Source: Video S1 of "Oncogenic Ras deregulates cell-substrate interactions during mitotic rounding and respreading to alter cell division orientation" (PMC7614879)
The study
The authors use MCF10A cells, a non-transformed human epithelial line, carrying a tamoxifen-inducible ER-HRas V12 fusion. Adding 4-OH-tamoxifen (4-OHT) switches on oncogenic Ras; ethanol is the control. They film cells going through mitosis and returning to interphase, and ask what Ras signalling does to cell shape and attachment.

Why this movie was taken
Videos S1 and S2 go with the part where LifeAct-GFP cells (a label for filamentous actin, shown in grey) were used to follow the cell margin through mitotic exit. The file has no caption. S1 is probably the ethanol control and S2 the 4-OHT condition, but this is inferred from their order and is not certain. Single panel, one cell in the centre with parts of neighbours at the edges. Live fluorescence on a fibronectin-coated glass-bottomed dish. The printed clock runs from 0 to 63 min over 22 frames, so about 3 min per frame. A scale bar is drawn, but its length is not stated.

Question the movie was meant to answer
How do the outline and actin of the cell change as it goes through division, and how does the area covered afterwards compare with that of the mother cell?

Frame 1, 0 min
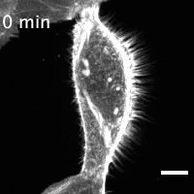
The system is a human mammary epithelial cell attached to fibronectin and to its neighbours, with LifeAct-GFP reporting filamentous actin. In interphase such a cell lies flat, holding the matrix through integrin adhesions and pulling on it with actomyosin. On entering mitosis, epithelial cells generally dismantle many adhesions, build a stiff, contractile cortex and round up, making room for the spindle. Actin-rich retraction fibres often stay anchored to the old footprint and can guide respreading after cytokinesis. The experiment asks how far the daughters reclaim that footprint, and whether oncogenic Ras, probably off here, changes the outcome.

The central cell is probably already retracting into mitosis. Its actin is concentrated in a thick cortex, its interior lacks the long stress fibres faintly visible in the neighbour above, and dense fine fibres radiate from its convex free edge, as expected where a margin has withdrawn from anchored points. Filopodia could look similar; whether the margin moves in or out along them will help decide. The cell is not yet round: it tapers toward neighbours at both ends, and a thinner strip, either its own lamella or part of a neighbour, borders its other side. The bright internal spots are probably actin on vesicles or small adhesive structures. Without a DNA marker, the exact mitotic stage remains open.

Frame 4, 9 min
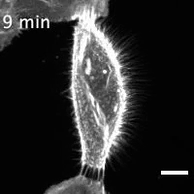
The cell is contracting away from its surroundings, as expected of mitotic rounding. Its convex margin has moved inward by a third to a half of the scale bar along the upper flank and by about a quarter lower down, roughly half of it in the first 3 min, while the fibres outside it stay extended over the vacated ground. This supports retraction fibres over newly growing filopodia: their tips are probably still held by integrins as the cortex pulls back.

The contact with the lower neighbour is also being pulled open. Its gap is small at 6 min and wider at 9 min, spanned by parallel actin-rich strands, probably membrane tethers held by surviving cell–cell or matrix attachments. The upper contact holds, its actin drawn into parallel bundles that suggest tension. The thin strip is therefore not part of the lower neighbour, and is more likely the cell's own lamella. Retraction is one-sided: the opposite margin barely moves beside the thick cell body and shifts outward by up to a fifth of the scale bar along the strip. A kinked internal actin line sharpens, perhaps a membrane fold. No furrow is visible.

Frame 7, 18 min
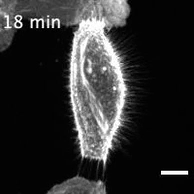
The cell is now shortening mainly along its long axis, so rounding continues but is still held back by its attachments. Its lower end withdraws by about a third of the scale bar while the neighbour's edge stays nearly still, stretching the tethers between them into longer, fainter strands. Cortical tension is probably drawing the end in faster than these attachments can release. The convex margin has stalled, with many retraction fibres still anchored outside it. The upper contact persists and its actin-rich zone broadens as that neighbour pushes a lobe into the adjacent free space.

Inside, two separate actin bundles become one curved line running almost end to end, perhaps as actomyosin gathers where the thicker body meets a thin lamella. A border with a second, overlapping cell would look similar, so assigning the strip to this cell is less secure than I suggested. The kinked line blurs to a faint streak by 12 min and is lost by 18 min, so it was transient, in keeping with a fold. No furrow is visible.

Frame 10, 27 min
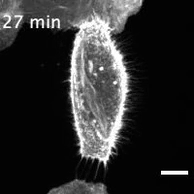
The cell has stopped shortening and is beginning to fill out, becoming a smoother oval. Its lower end holds position on the remaining tethers, while the upper part of its convex margin bulges outward by about a sixth of the scale bar, starting after 18 min and fastest after 24 min, and the covered area rises by only a few per cent. Cortical tension acting against internal pressure, which typically rises in mitosis, would bow out flattened flanks this way. The start of respreading is an alternative, but no furrow is visible. The visible fibres outside that margin become shorter and sparser, probably because the bulge covers their bases and some detach.

At the upper contact, the dense actin band loosens into a broader mesh and its bundles toward the neighbour shorten, suggesting reduced or redistributed tension there. That neighbour keeps extending its lobe.

The long internal actin line frays into weaker strands that still run along its course. This fits a loosening contractile bundle or a relaxing fold within one cell, and weakens, without excluding, the overlapping-cell reading.

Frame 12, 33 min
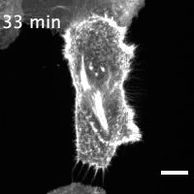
The cell has probably left metaphase and begun dividing: its middle narrows by roughly a sixth, mostly after 30 min, while both halves spread. This fits an early furrow between two future daughters, though without a DNA marker anaphase is inferred. Respreading begins before any division is complete. An actin-rich protrusion forms on the upper half's free flank by 30 min, and by 33 min the lower half follows, advancing nearly a scale bar over ground where retraction fibres lay, while the upper half also widens by about a third of a scale bar on its opposite flank. The lower end starts to creep back along its tethers. At the waist the fibres stay exposed. The actin cap at the upper contact thins as that half widens, consistent with polar cortical relaxation and probably Rac/Arp2/3-driven protrusion, while RhoA–myosin II typically drives equatorial contraction.

Two internal bundles thicken near the waist where the frayed line ran. They lie along the division axis, so they are not an obvious contractile ring; they may be basal actomyosin or folds gathered by constriction. With protrusion following so soon, the slight bulge at 27 min may have been early respreading.

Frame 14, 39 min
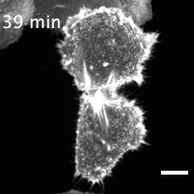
The cell is now clearly in cytokinesis, with two future daughters separated by a deep furrow, which settles the anaphase question left open at 33 min. The waist narrows steadily, by about a sixth by 36 min and by more than a quarter in all by 39 min, presumably under RhoA–myosin II contraction. Both flanks move in at first; then the free side does most of the moving and sharpens into a cleft. By 39 min a thin actin line crosses the waist, probably one daughter's new edge. A broad connection remains, so separation is incomplete.

Internal bundles now converge on the furrow, the central one compacting into a dense focus with fanning strands. Constriction is probably gathering basal actin or membrane folds there, making an overlapping cell unlikely.

Respreading continues alongside. The upper daughter's free flank advances by about two-thirds of a scale bar, farther at its leading point, with actin arcs forming behind its spiky rim, as retrograde flow would produce. The lower daughter extends along its tethers by more than half a scale bar toward the neighbour, which is itself withdrawing, while its straight flank barely moves. Most fibres beside the furrow are overrun or released as the flanks close in, with faint ones left in the cleft.

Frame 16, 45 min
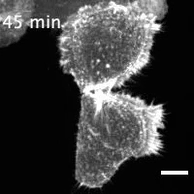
The daughters are finishing furrow ingression while they respread. The connection narrows by only about a tenth more, and dark gaps open within it by 42 min, crossed by short actin strands. Each daughter now has its own actin-rich facing edge, though the dense actin could hide a midbody bridge, so abscission cannot be judged. The upper daughter's internal bundles shorten and disappear or merge into its facing edge, while the lower focus narrows and its fan fades, probably as furrow actomyosin disassembles and tension redistributes.

Spreading now favours the lower daughter. Its free flank advances about two-thirds of a scale bar, faster after 42 min, building a broad lamellipodium with radial ribs and transverse arcs, as actin polymerisation with retrograde flow would produce. The upper daughter fills in its flank as its corner beside the furrow withdraws, and extends farther along its neighbour.

The lower end advances by about a quarter of a scale bar as the adjacent neighbour withdraws from view, and most tethers are lost. A curved internal line, beaded since 33 min, is continuous at 42 min but fragmented by 45, probably a transient fold where the thick cell body meets the thinner tail.

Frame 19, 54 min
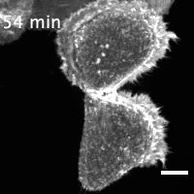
The daughters have largely finished remodelling the furrow and are shifting from separation to flattening, while staying attached to each other. The lower daughter's dense actin spur persists at 48 min and is almost gone by 51, supporting disassembly of the furrow actomyosin; its internal lines vanish too, as transient folds would. The gaps between the facing edges nearly close, leaving a compact actin-rich seam that is probably a nascent cell–cell junction. It could still hide a midbody, so abscission remains open.

The upper daughter now leads spreading. Its free flank advances about half a scale bar, mostly by 51 min, and actin arcs now outline a thick cell body inside a thinner lamella. The lower daughter mainly fills the concavities on either side of its lamellipodium, while its straight flank retracts slightly. By 54 min, actin bundles run from the seam along the bases of both lamellipodia, probably contractile arcs fed by retrograde flow and linking tension to the new contact.

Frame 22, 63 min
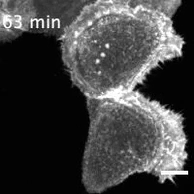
The daughters are still spreading at the last frame, and now in a polarised way. Both push lamellipodia toward the same free side while their opposite flanks retract by up to a quarter of a scale bar. Stationary actin puncta in the upper daughter argue against stage drift and favour matrix-anchored structures over vesicles. The lower daughter leads, first with pointed advances at 57–60 min, then with a broad sheet about two-thirds of a scale bar farther out, crossed by short curved strands, probably ruffles or arcs.

The gap in the seam closes by 57 min, and the contact lengthens toward the cleft by about half a scale bar as the adjoining lamellae meet, strengthening the nascent-junction reading. Abscission remains unresolved. The bundles at the lamellipodial bases loosen into finer strands, probably as contractile arcs disassemble or redistribute tension.

The daughters have regained a flattened, adherent form. Together they cover about 2.5 times the mother's outline at 0 min and about 1.6–1.7 times that outline plus its fibre-marked ground, and the area is still rising by about 4% every 3 min. Their final area, and the Ras condition, therefore stay open.

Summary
A dividing epithelial cell must loosen its grip on matrix and neighbours, constrict, then re-adhere. From 0 to 18 min the cell retracts within a thick actin cortex, leaving retraction fibres on its free side and stretching tethers to the lower neighbour. Its footprint never becomes round, staying more than twice as long as wide, probably because these attachments hold it; MCF10A cells with low Ras–ERK activity are known to stay more spread in mitosis (PMC7063569). Its flanks bulge slightly by 27 min. By 30 min protrusion begins, and by 33 min the waist narrows, so respreading overlaps the start of division. The furrow is deep by 39 min, while internal actin bundles gather at it. Cortical tension at the equator and actin-driven protrusion at the poles probably act together here, though myosin, RhoA and Rac were not labelled. By 45 min both daughters have broad, actin-rich margins, the lower one a ribbed lamella. The furrow actin then disassembles, and by 57 min the gap between daughters closes into a seam, probably a new junction. At 63 min they are flat, adherent and still spreading. Abscission cannot be judged.

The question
The movie answers this partly. The outline changes clearly: retraction (0–18 min), furrowing with polar protrusion (30–39 min), then flattening (45–63 min). Actin shifts from a thick cortex to furrow bundles, then to lamellae and a seam. The two daughters at 63 min together cover roughly 2.5 times the mother's outline at 0 min, about 2.9 times her smallest footprint (18 min), and about 1.6–1.7 times the 0 min outline plus its fibre-marked ground; each alone exceeds that outline by about a fifth to a quarter. These are rough values, because the upper border overlaps a neighbour. The flat interphase mother is not shown, and spreading is unfinished and not yet slowing. One cell of inferred condition cannot show what Ras does.

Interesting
1. Both daughters end up spreading toward the side that held dense retraction fibres, passing the fibre tips by about a scale bar at 63 min. The upper daughter first spreads on both flanks; the opposite flanks retract only late. Retraction fibres are reported to pattern daughter spreading (PMC4949487), and later migration may carry it further. The late asymmetry is clear; the cause is a guess. Film active β1 integrin, cut the fibres with a laser, or use patterned fibronectin.

2. The cell divides along the axis joining its two neighbours, without fully rounding, and its densest fibres lie on a flank rather than at either pole. Work on HeLa cells links the spindle to fibre-rich, fast-retracting cortex (PMC4910015), so here tension through surviving contacts may matter more. Moderately plausible, but cell shape alone could do it, and this is one cell. Label spindle and DNA, sever tethers or block E-cadherin, and score many divisions.

3. Thick actin bundles appear at the waist along the division axis by 33 min, converge on the furrow, and are nearly gone by 51 min. They may be basal contractile bundles or folded membrane. Their presence is clear; their identity is not. Image myosin II and a membrane marker in three dimensions, with acute ROCK inhibition.

